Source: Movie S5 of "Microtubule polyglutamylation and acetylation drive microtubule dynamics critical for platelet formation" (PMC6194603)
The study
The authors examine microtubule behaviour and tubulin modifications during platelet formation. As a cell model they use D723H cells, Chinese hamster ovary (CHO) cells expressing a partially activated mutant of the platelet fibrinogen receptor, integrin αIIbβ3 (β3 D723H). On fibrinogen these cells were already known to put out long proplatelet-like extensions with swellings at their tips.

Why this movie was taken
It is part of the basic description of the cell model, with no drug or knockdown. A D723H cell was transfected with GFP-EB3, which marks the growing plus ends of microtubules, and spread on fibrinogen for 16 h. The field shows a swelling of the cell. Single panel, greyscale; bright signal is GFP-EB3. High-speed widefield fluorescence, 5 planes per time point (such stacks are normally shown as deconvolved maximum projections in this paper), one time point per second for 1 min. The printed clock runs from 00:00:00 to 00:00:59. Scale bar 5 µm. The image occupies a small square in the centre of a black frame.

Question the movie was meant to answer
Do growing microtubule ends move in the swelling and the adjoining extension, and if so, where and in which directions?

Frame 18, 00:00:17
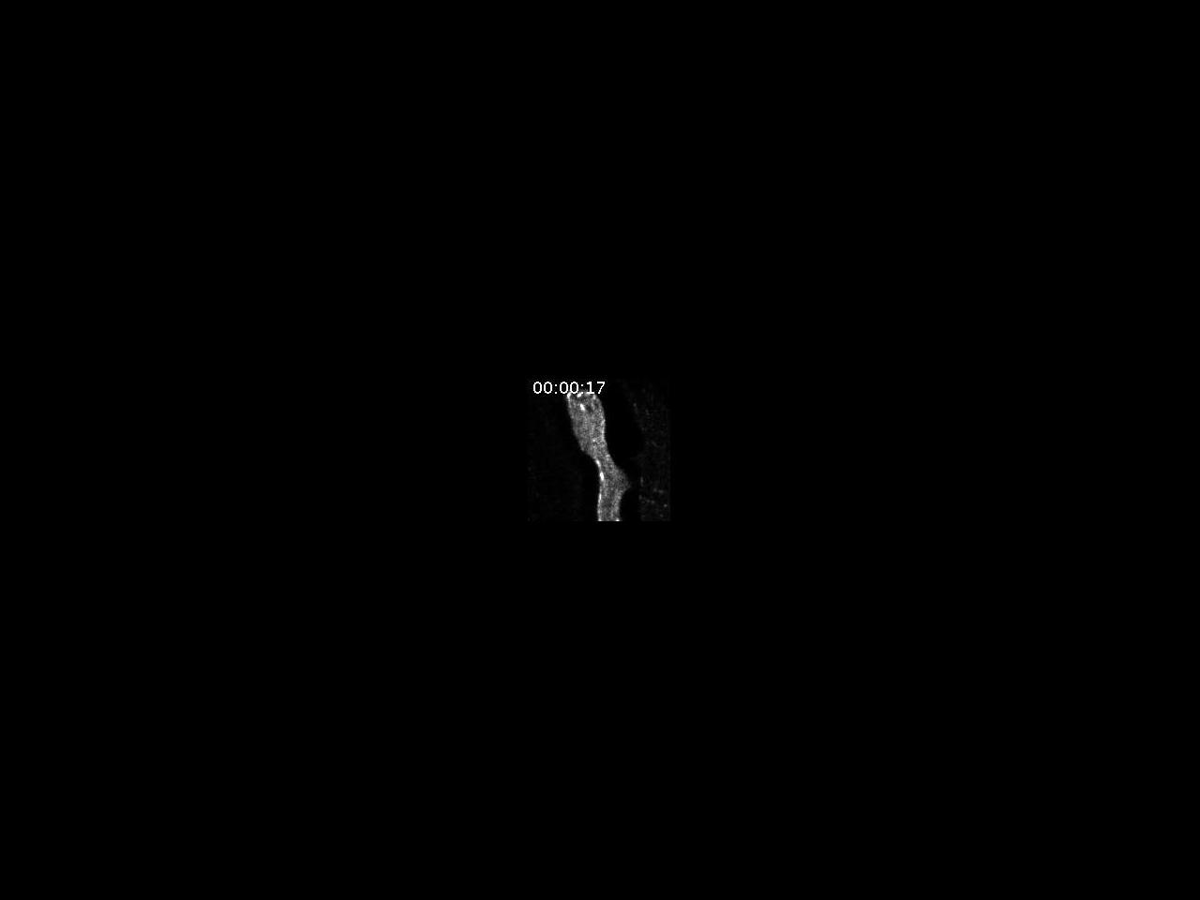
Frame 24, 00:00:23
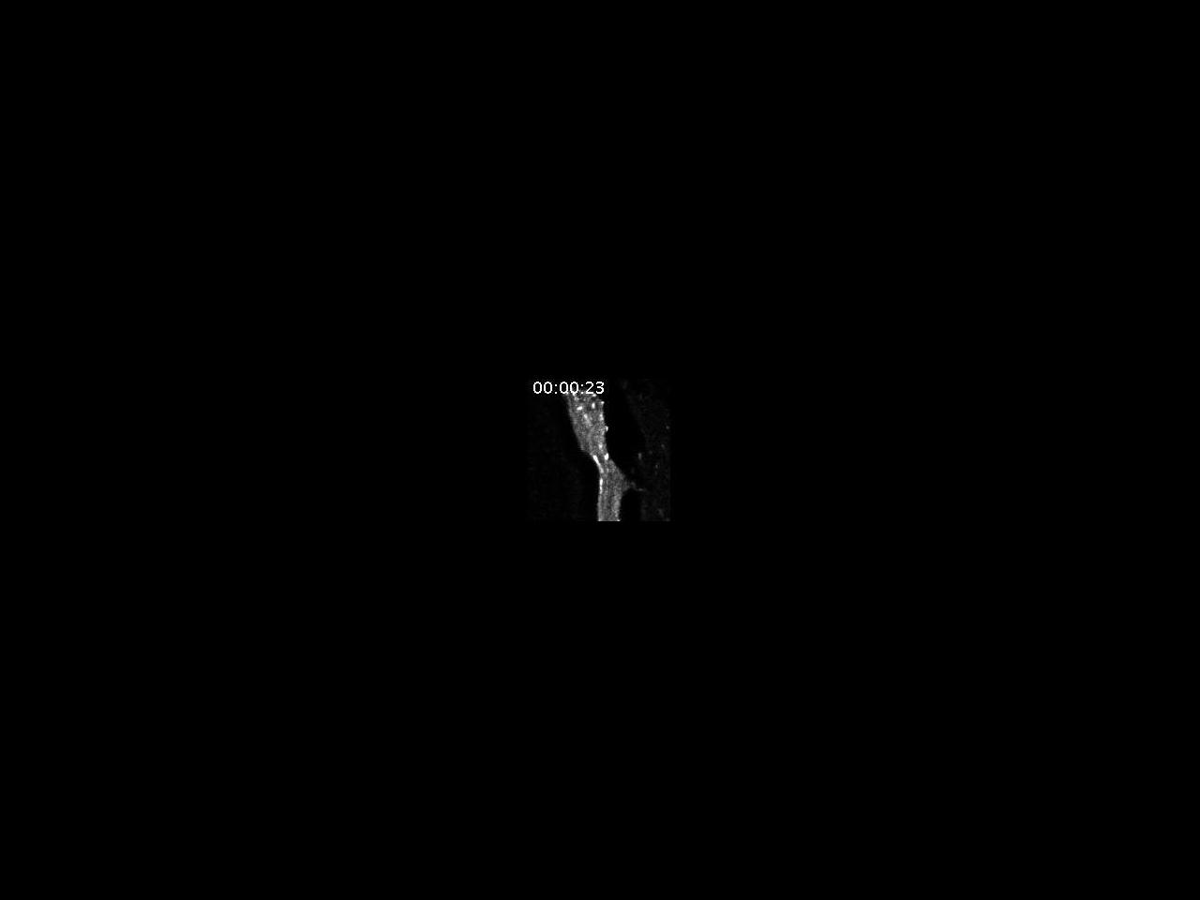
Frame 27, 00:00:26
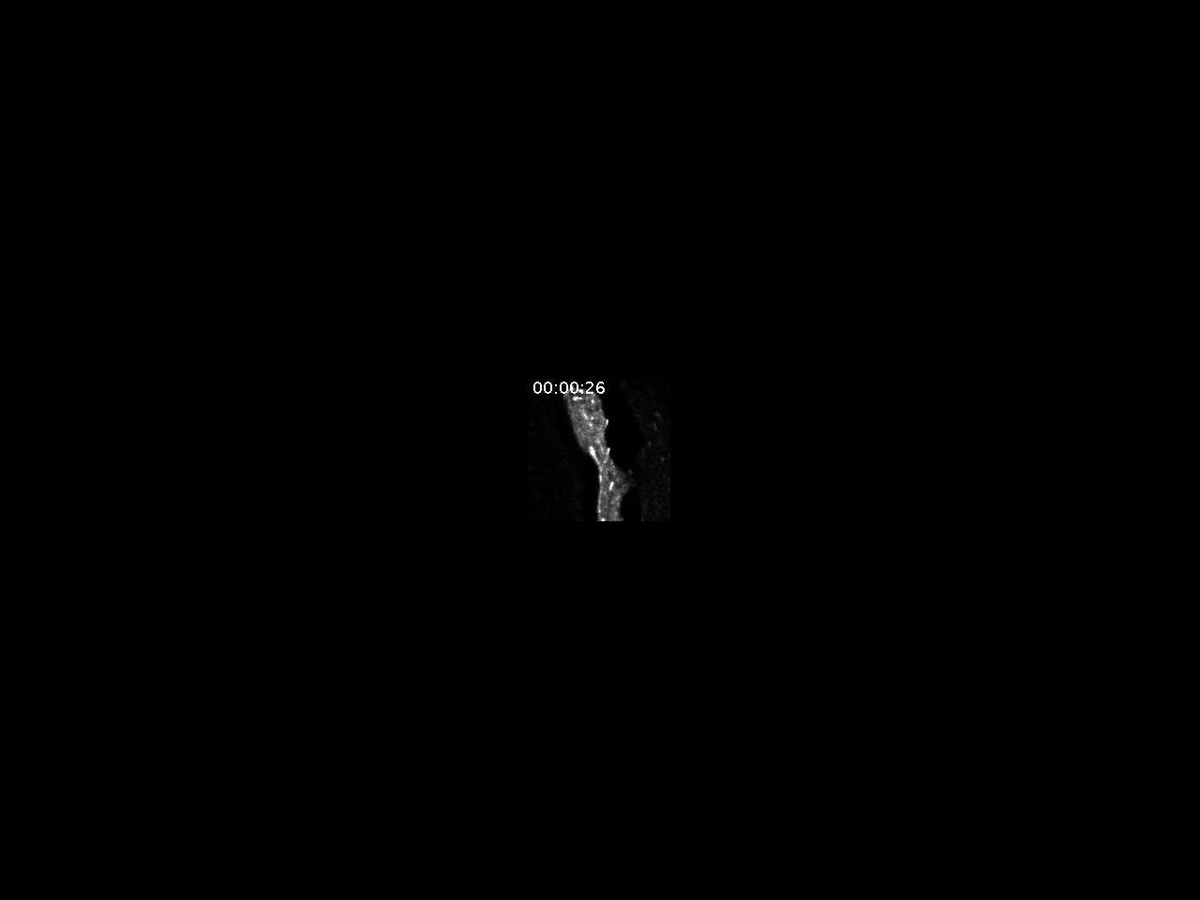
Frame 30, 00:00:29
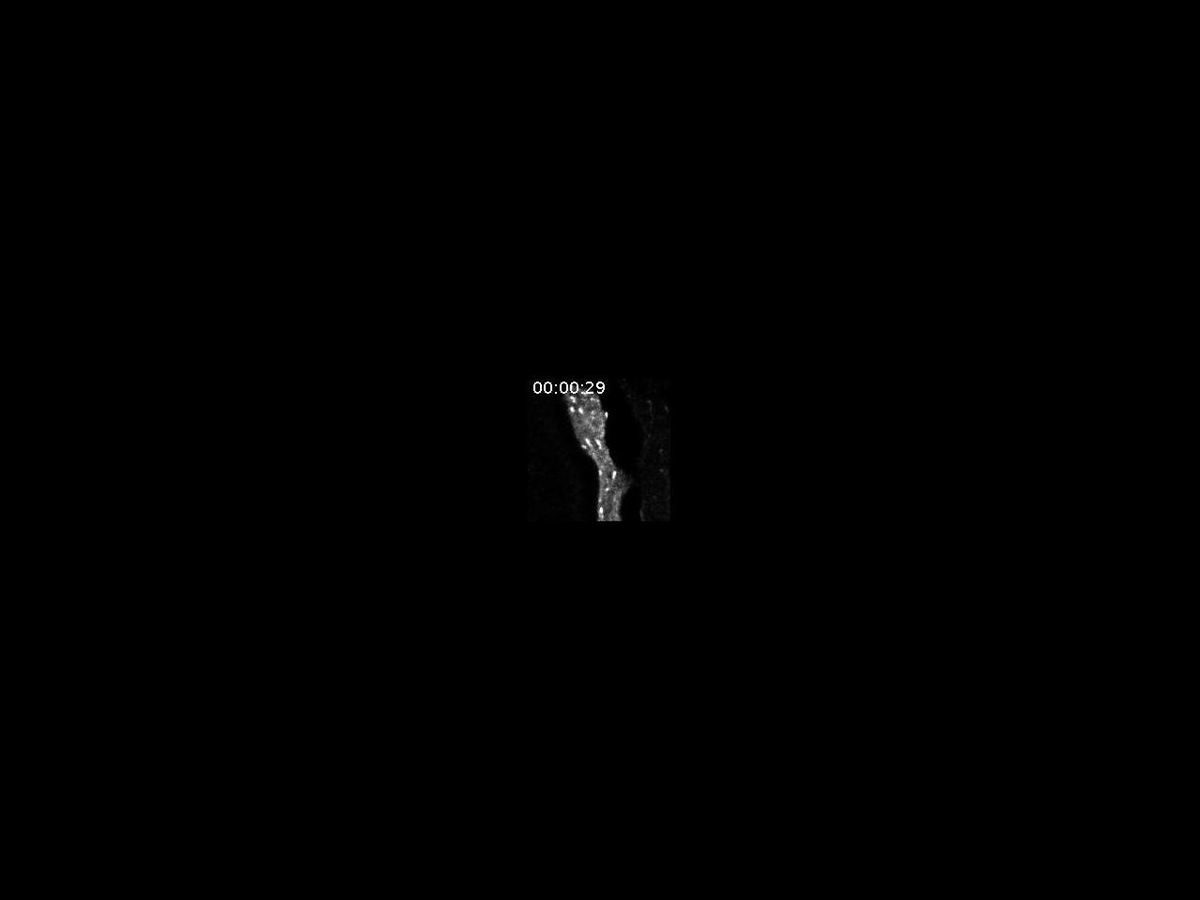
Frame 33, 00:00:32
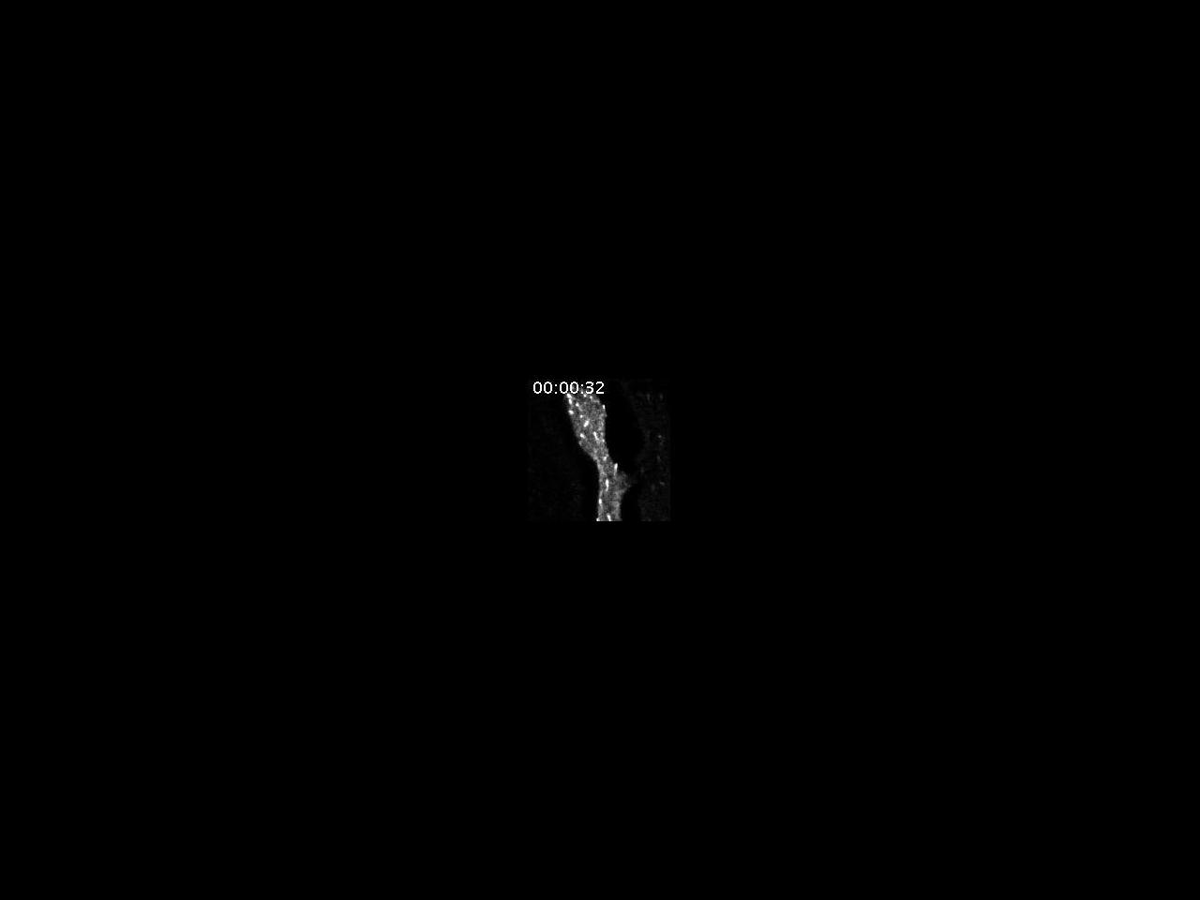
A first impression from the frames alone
A membrane bump about 0.2 µm high travels along the margin with one EB3 comet, then flattens. Frames: from 21 to 32 s an EB3 spot sits in a small bump. The two move tipward together by about 1.7 µm, the EB3 signal lengthens, and the edge later lies nearly smooth. Knowledge: a polymerising microtubule can exert pushing force, but cell membranes usually resist single ends because of the actin cortex. Inference: the cortex here may be soft enough for one end or a small bundle growing almost tangentially to deform it. Alternatively, a travelling membrane wave or actin structure could carry the end along. The reversible, moving deformation is not covered by the background.

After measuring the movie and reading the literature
Growing microtubule ends skim just outside cell outline
In one cell, a growing microtubule end runs about 2 µm along one side of a platelet-like swelling, about 0.1 µm outside the usual outline, so it may lift a tiny ridge of membrane, although the membrane itself was not labelled and much of the visible bump is blur.

What cannot be tested comes first. This movie has no membrane or actin label and no drug, and the one other EB3 movie is too coarse and shows no clear bump. Everything below concerns one margin of one cell.

A growing microtubule end appears at the swelling's margin at 21 s and runs tipward for about 2 µm until 35 s at 9-10 µm/min, within the range of other comets in this cell and of platelet microtubules.

The first reader saw a 0.2 µm bump. The drawn outline moves out by 0.24-0.28 µm, but a spot this bright on an unmoved edge would shift it 0.10-0.16 µm by blur alone. I therefore measured where the comet's centre lies. It arcs from 0.04 to 0.15 µm outside the comet-free edge and back to 0.01 µm; an independent pre-comet background gives the same arc, and implanted test spots show no bias. Something real remains, about half the drawn height and below the resolution limit.

It is a minority event: 4 of 16 linked tracks on this margin reached 0.10 µm, 9 reached 0.06 µm, and 5 stayed outside on average. By the opposite margin 0 of 160 detections passed 0.031 µm, yet that margin tapers more gently, so the contrast does not show a one-sided soft cortex.

The likeliest reading is that some ends growing nearly parallel to the surface lift a narrow membrane ridge. No outline shift leads the end, which disfavours a wave carrying it. A dim pre-existing rim remains possible, as does a shift created by deconvolution. The 'flattening' happens as EB3 fades, so a microtubule still holding up the membrane would go dark; reversibility is not shown. Pushing force and one end versus a bundle are also untested; near the end the signal splits in two, one spot nearly static.

The paper's Fig. 1d shows this very cell, bump included at 23 and 27 s, with the colour track outside the outline. The passages read mention only comets entering, turning and leaving. The figure's bar is labelled 10 µm where the movie's is 5 µm, so sizes and speeds could be double. Fig. S1C's actin images are 5 min apart.

Growing ends raising membrane is known in toxin-treated cells and vesicles. A tangential, travelling, drug-free case in a proplatelet-like swelling was not found in a limited search: a modest new case of a known kind.

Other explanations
1. Comet inside an already present thin, dim rim beyond the cytosol half-maximum, no deformation (about 25%). For: cytosol in a thin lip would be dim and deconvolution suppresses faint signal. Against: this margin is steep, falling from 95 to 4 grey levels within 3 px of the edge point; the comet peaks where the pre-comet level is 9-34. Not excluded.

2. Blur or deconvolution artefact (about 10%). For: simulation gives 0.10-0.16 µm of false outline shift, and the dark gap inside the comet may be ringing. Against: implanted spots show no centroid bias. Limit: spots were added after deconvolution, so a shift made by the deconvolution itself is untested.

3. A travelling membrane or actin wave carrying the end (about 5%). For: LifeAct shows a dynamic cortical actin ring in swellings, at 5-min intervals. Against: no shift ahead of the end; ordinary growth speed.

4. Drift or focus: excluded; the slow edge drift is about 1 px over the minute while the bump is local and moving.

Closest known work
PMC2757728 (passages read), nearest. Same: GFP-EB3 ends reach the cortex and raise membrane protrusions. Differs: needs toxin-damaged actin, ends point outward and build long protrusions; in untreated cells comets faded at the cortex. What is left as new: a small (about 0.1 µm), tangential, travelling case without any drug, in a proplatelet-like swelling - seen in one cell and without a membrane marker.

PMC7090928 (passages read): growing ends deform vesicles in vitro through EB3-membrane links (about 0.5 pN), including short non-tubular deformations that retract. Purified system.

PMC12084157 (only the abstract passage seen): travelling deformations of vesicles driven by microtubules plus motors, not growth of single ends.

PMC11285727 (passages read): review; platelet microtubules grow at 7.7 µm/min on average (2.4-12.2), matching the speeds here at the movie scale; no comet-linked bump in the passages read.

PMC4467435 (abstract opening only): microtentacles form when outward-expanding microtubules overcome the actin cortex in detached tumour cells.

PMC7589885 (opened with search words EB3/EB1/comet/swelling; no match): later proplatelet paper.

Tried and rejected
Threshold outline as bump height: rejected, a third to over half may be brightness. Asymmetry between margins as evidence for a one-sided weak cortex: rejected, because the opposite margin tapers and comets there could lift the upper surface unseen. Far-offset detections (above 0.4 µm): discarded as background or failed edge fits; rows from y 98 down were not used. Which leads, membrane or comet: not resolvable from one channel at 1 frame/s. True flattening: not resolvable once EB3 fades. Movie S7 as a replicate: too coarse.

